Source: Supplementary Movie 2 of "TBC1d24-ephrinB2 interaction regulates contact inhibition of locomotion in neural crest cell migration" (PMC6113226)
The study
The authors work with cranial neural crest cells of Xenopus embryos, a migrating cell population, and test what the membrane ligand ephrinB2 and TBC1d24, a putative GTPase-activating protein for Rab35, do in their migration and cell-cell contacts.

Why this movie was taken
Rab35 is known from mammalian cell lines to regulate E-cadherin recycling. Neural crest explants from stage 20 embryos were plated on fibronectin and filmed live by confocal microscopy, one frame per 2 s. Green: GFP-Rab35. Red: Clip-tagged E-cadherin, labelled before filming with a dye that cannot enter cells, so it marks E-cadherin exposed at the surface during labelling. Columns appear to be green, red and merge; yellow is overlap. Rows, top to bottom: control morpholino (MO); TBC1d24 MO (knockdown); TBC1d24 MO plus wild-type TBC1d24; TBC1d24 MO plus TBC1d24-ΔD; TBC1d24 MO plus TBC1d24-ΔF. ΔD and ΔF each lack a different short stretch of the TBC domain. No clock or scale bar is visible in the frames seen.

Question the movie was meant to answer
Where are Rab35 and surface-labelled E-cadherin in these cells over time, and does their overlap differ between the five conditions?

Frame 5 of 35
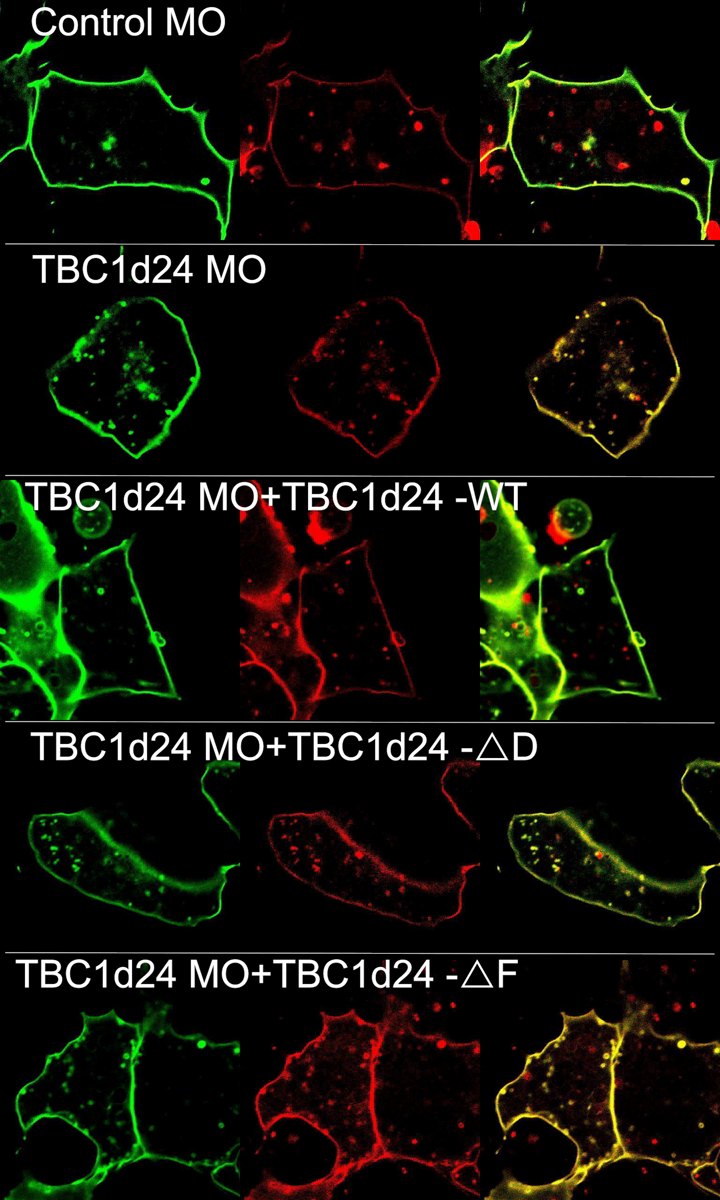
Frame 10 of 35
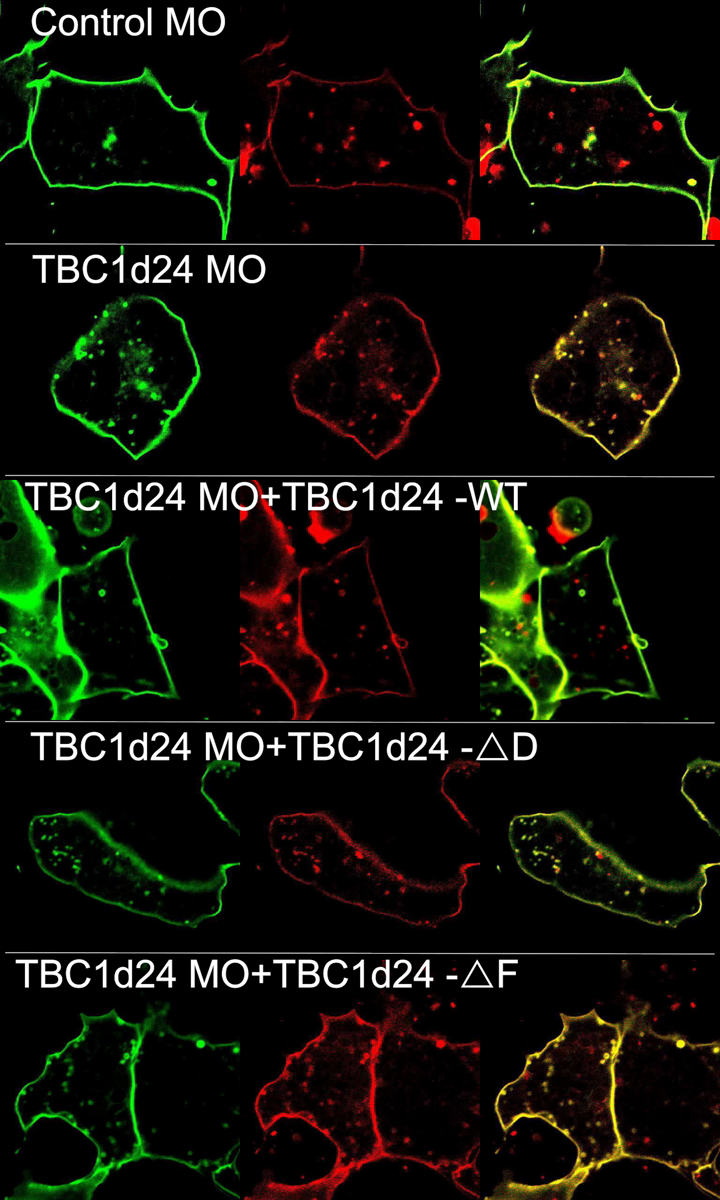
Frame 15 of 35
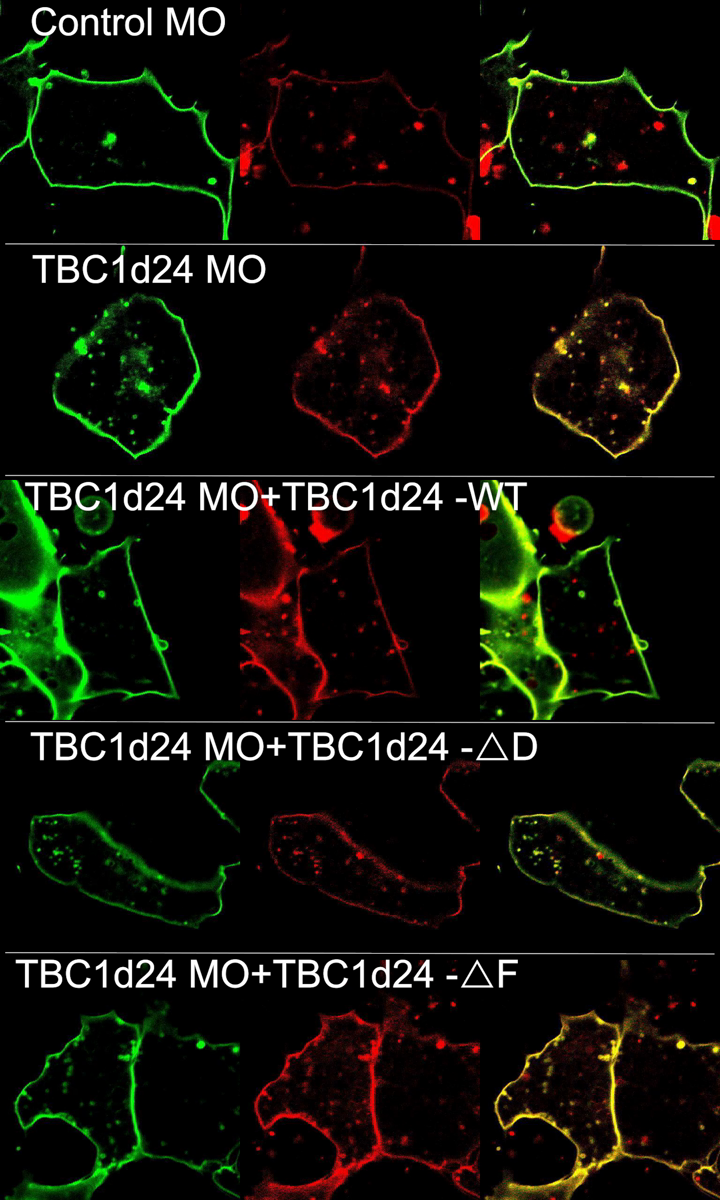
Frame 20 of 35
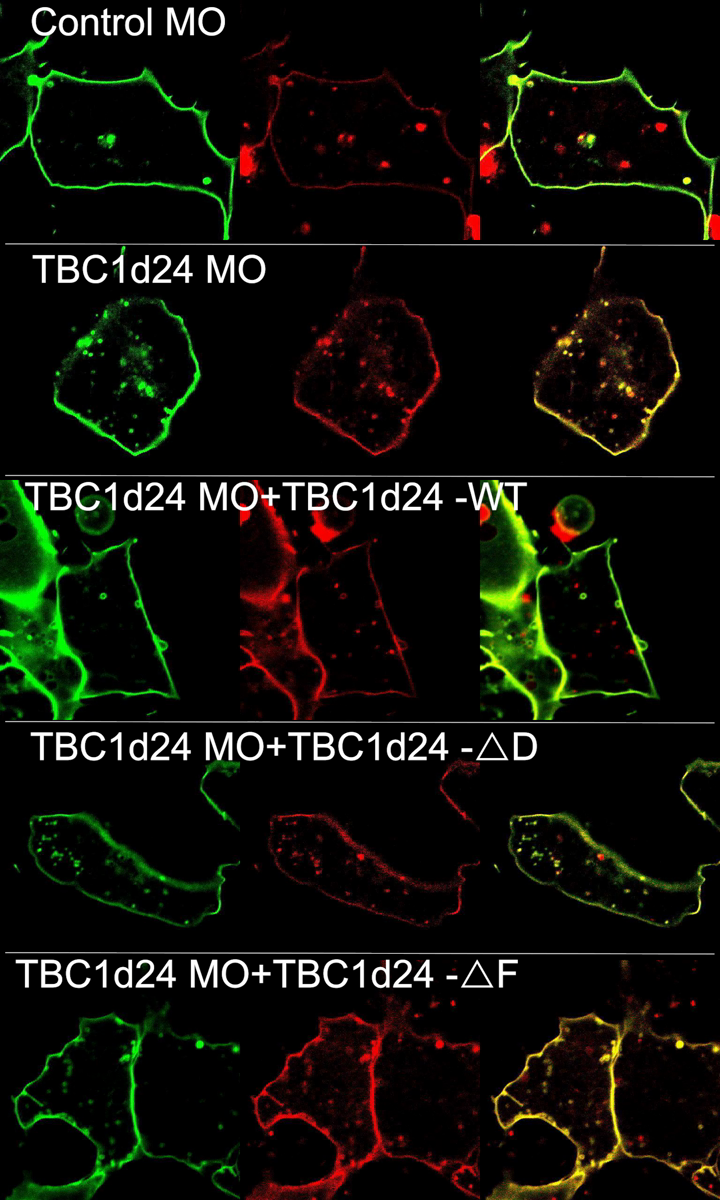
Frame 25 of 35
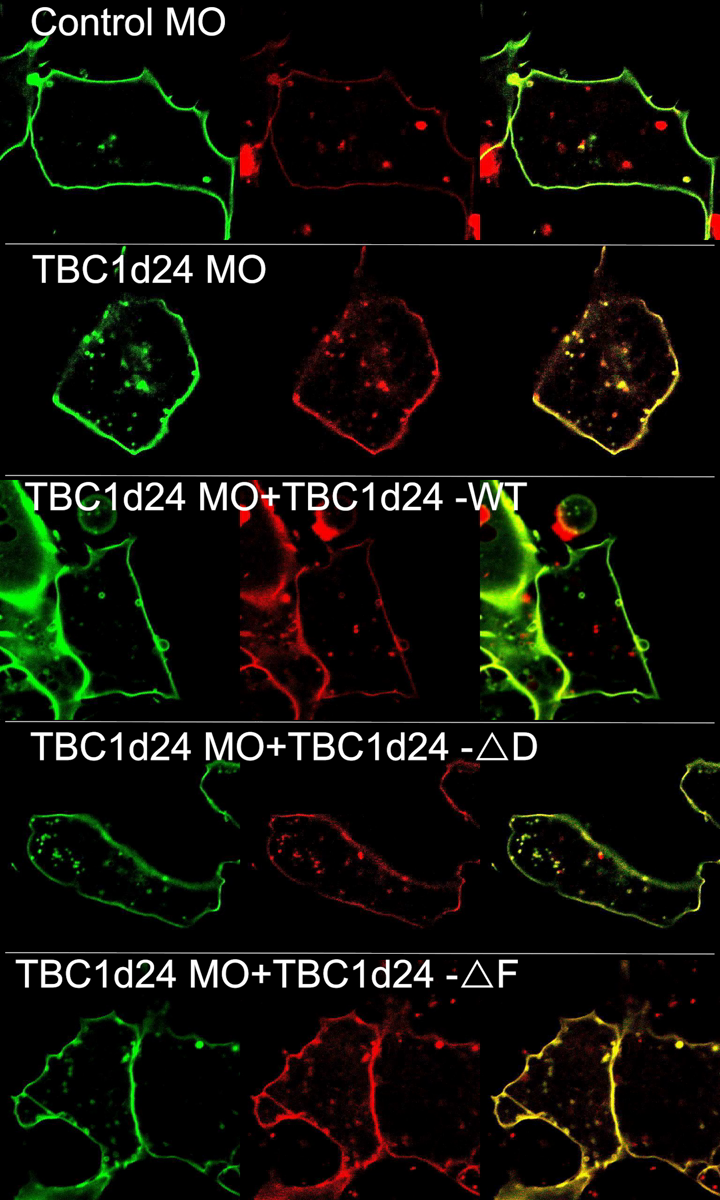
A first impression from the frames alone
A persistent hollow Rab35-rich vesicle keeps E-cadherin on its rim and then dims, unlike the cell's other E-cadherin puncta. Seen: one vesicle becomes ring-shaped by frame 5, stays hollow for most of the movie with both markers on its rim, and is dimmer and hard to resolve as a ring by frames 33-35. Most other E-cadherin puncta in this cell are Rab35-poor. Earlier measurement in the notes: its E-cadherin relative to Rab35 starts near the plasma-membrane proportion and falls. Inference: it may be a macropinosome or large early endosome made of bulk surface membrane, with E-cadherin being sorted out while Rab35 stays. If so, Rab35 separation in rescued cells happens after uptake, at an identifiable stage. Dye bleaching or loss of focus could explain the fall.

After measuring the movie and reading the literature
Hollow vesicle with surface-membrane makeup that fades
In one rescued frog neural crest cell, a single hollow bubble about 1 µm wide carries Rab35 and E-cadherin in about the same proportion as the cell surface for most of a one-minute movie and then shows relatively less E-cadherin while fading; whether that late change is sorting, bleaching or focus cannot be decided from this one object.

What cannot be tested comes first. The vesicle is present in frame 1, so its uptake was not filmed, and one focal plane with no fluid or endosome marker cannot show whether it is a macropinosome, another large endosome, or a membrane fold. Everything below rests on one vesicle in one cell.

The observation holds. In the wild-type-rescue row a round object about 1 µm wide is compact in frames 1-4, becomes hollow with both markers on its rim from frame 5, stays mostly so to about frame 30, and is compact and dimmer at the end. Most other E-cadherin spots in this cell carry little Rab35, though about a quarter of detections do carry substantial Rab35. At equal Rab35 brightness the ring's E-cadherin is close to that of the cell's own plasma membrane through frame 29. That supports surface membrane as its source, as an inference.

The first reader then proposed that E-cadherin is sorted out while Rab35 stays. Rab35 does not simply stay: its signal falls by more than half. The E-cadherin share, relative to membrane, goes 1.13, 0.99, 0.97 and 0.74. I first took this for bleaching and defocus. A stricter comparison weakened both. In the same row the ring's ratio falls to 0.67, against 0.91, 1.03 and 0.91 for a loop, an edge ring and a detached sphere, so it exceeds 3 of 3 controls. Hollowness, my proxy for focus, does not predict the ratio before frame 30, and the four earlier compact frames have normal ratios.

Movie 3 keeps a non-sorting cause open. A ring outside the cell, with almost no saturated pixels, falls to 0.24 of its starting ratio while plasma membrane falls to 0.55; sorting into the cell cannot explain that. But the second outside body falls only to 0.68, no more than membrane, so this is 1 of 2. Same-cell plasma membrane is therefore not a proven bleaching control for isolated membrane, and not disproven either. Defocus with a colour-dependent depth offset also remains possible, since the fall coincides with loss of the ring.

The paper prints what appears to be this object as a dot in Fig. 5f and plots pooled overlap only; the passages read give no time course. The nearest work opened shows Rab35 arriving at, leaving and returning to phagosomes in macrophages (PMC4502309), without cadherin. What is left as new is a single two-colour history: a surface-like vesicle whose E-cadherin share drops late, cause unresolved. Sorting has about a one-in-five to one-in-four chance. Z-stacks, dextran and many vesicles would decide it.

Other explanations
Causes of the fall: (1) E-cadherin leaves faster than Rab35 (sorting): about 25%. For: exceeds 3 of 3 same-movie controls; focus proxy does not explain it. Against: n = 1; Rab35 falls by more than half too, so it does not simply stay; no E-cadherin-rich tubule or bud seen leaving; fall coincides with loss of the ring; 1 of 2 outside bodies in Movie 3 shows an excess fall without sorting. (2) Defocus with a small colour-dependent depth offset: about 35%. For: timing with loss of ring and dimming. Against: frames 1-4 and 11. It would need exit on the opposite side; untestable in one plane. (3) Bleaching of an isolated membrane: about 25% as main cause; the same-movie controls oppose it. (4) Other, including an added Rab35-only signal (green elongated to the upper right at f30-33): about 15%; all halves fall alike.
Identity: surface fold or tube seen in section, about 20%; a loop and a ring sit on this cell's edge. Shed body on or under the cell, about 15%; such rings exist outside the Movie 3 cell; against, the ring moved about 5 px, while the row drifted about 2 px or less. Image artefact, below 5%.

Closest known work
Nearest opened: PMC4502309 (passages read): in RAW264 macrophages Rab35 accumulates on phagocytic cups, leaves new phagosomes by about 6 min and is back by 27 min. Same: Rab35 on large compartments derived from the surface. Differs: particle uptake, no cadherin, other cell type. What is left as new: a two-colour ratio followed on one vesicle in a neural crest cell, n = 1. 
PMC6113226 (source, opened): same cells and markers, pooled overlap only. PMC8325962 (passages): VAMP3 leaves RPE-1 macropinosomes by tubules, a precedent for sorting; no E-cadherin or Rab35 test in passages returned. PMC10615368 (passages): dextran uptake and mGFP-marked macropinosome cups in SW480 cells; Xenopus work in the abstract. PMC9144176 (abstract passage): macropinocytosis can remove surface cadherins. PMC4326200 (abstract opening only): Arf6 and EGF-induced E-cadherin internalisation in MCF-7. PMC9270958 (abstract opening only): chick cranial neural crest cells release extracellular vesicles. Eight of nine searches at most bear on this, and none returned E-cadherin against Rab35 on a single vesicle; the search covers titles and abstracts only.

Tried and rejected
My first draft called the fall mostly bleaching plus defocus. Retesting with unsaturated pixels and common windows went against that, so I withdraw it. The earlier Movie 3 values included saturated pixels for the inside body and the outside round body (27-48% before the cut at frames 28-29) and I had quoted PM only after its first, largest drop (0.19 to 0.13); both are corrected here. Movie 3 has a field jump between frames 28 and 29; the outside ring had already fallen from 0.335 to 0.147 before it. A check and a check gave larger loop and similar sphere falls than; the unsaturated values are preferred. The sphere rim is dim and partly under the label text, so its noise is large (SD up to 0.05). Rejected: splice, channel bleed, misregistration, display scaling as sole cause, whole-field focus loss. The ring detector of a check missed the visible ring and was discarded; that of a check found it in 6 of 8 sampled frames (15 to 34 only; missed at 5 and 8), so it cannot establish absence of rings in other rows.

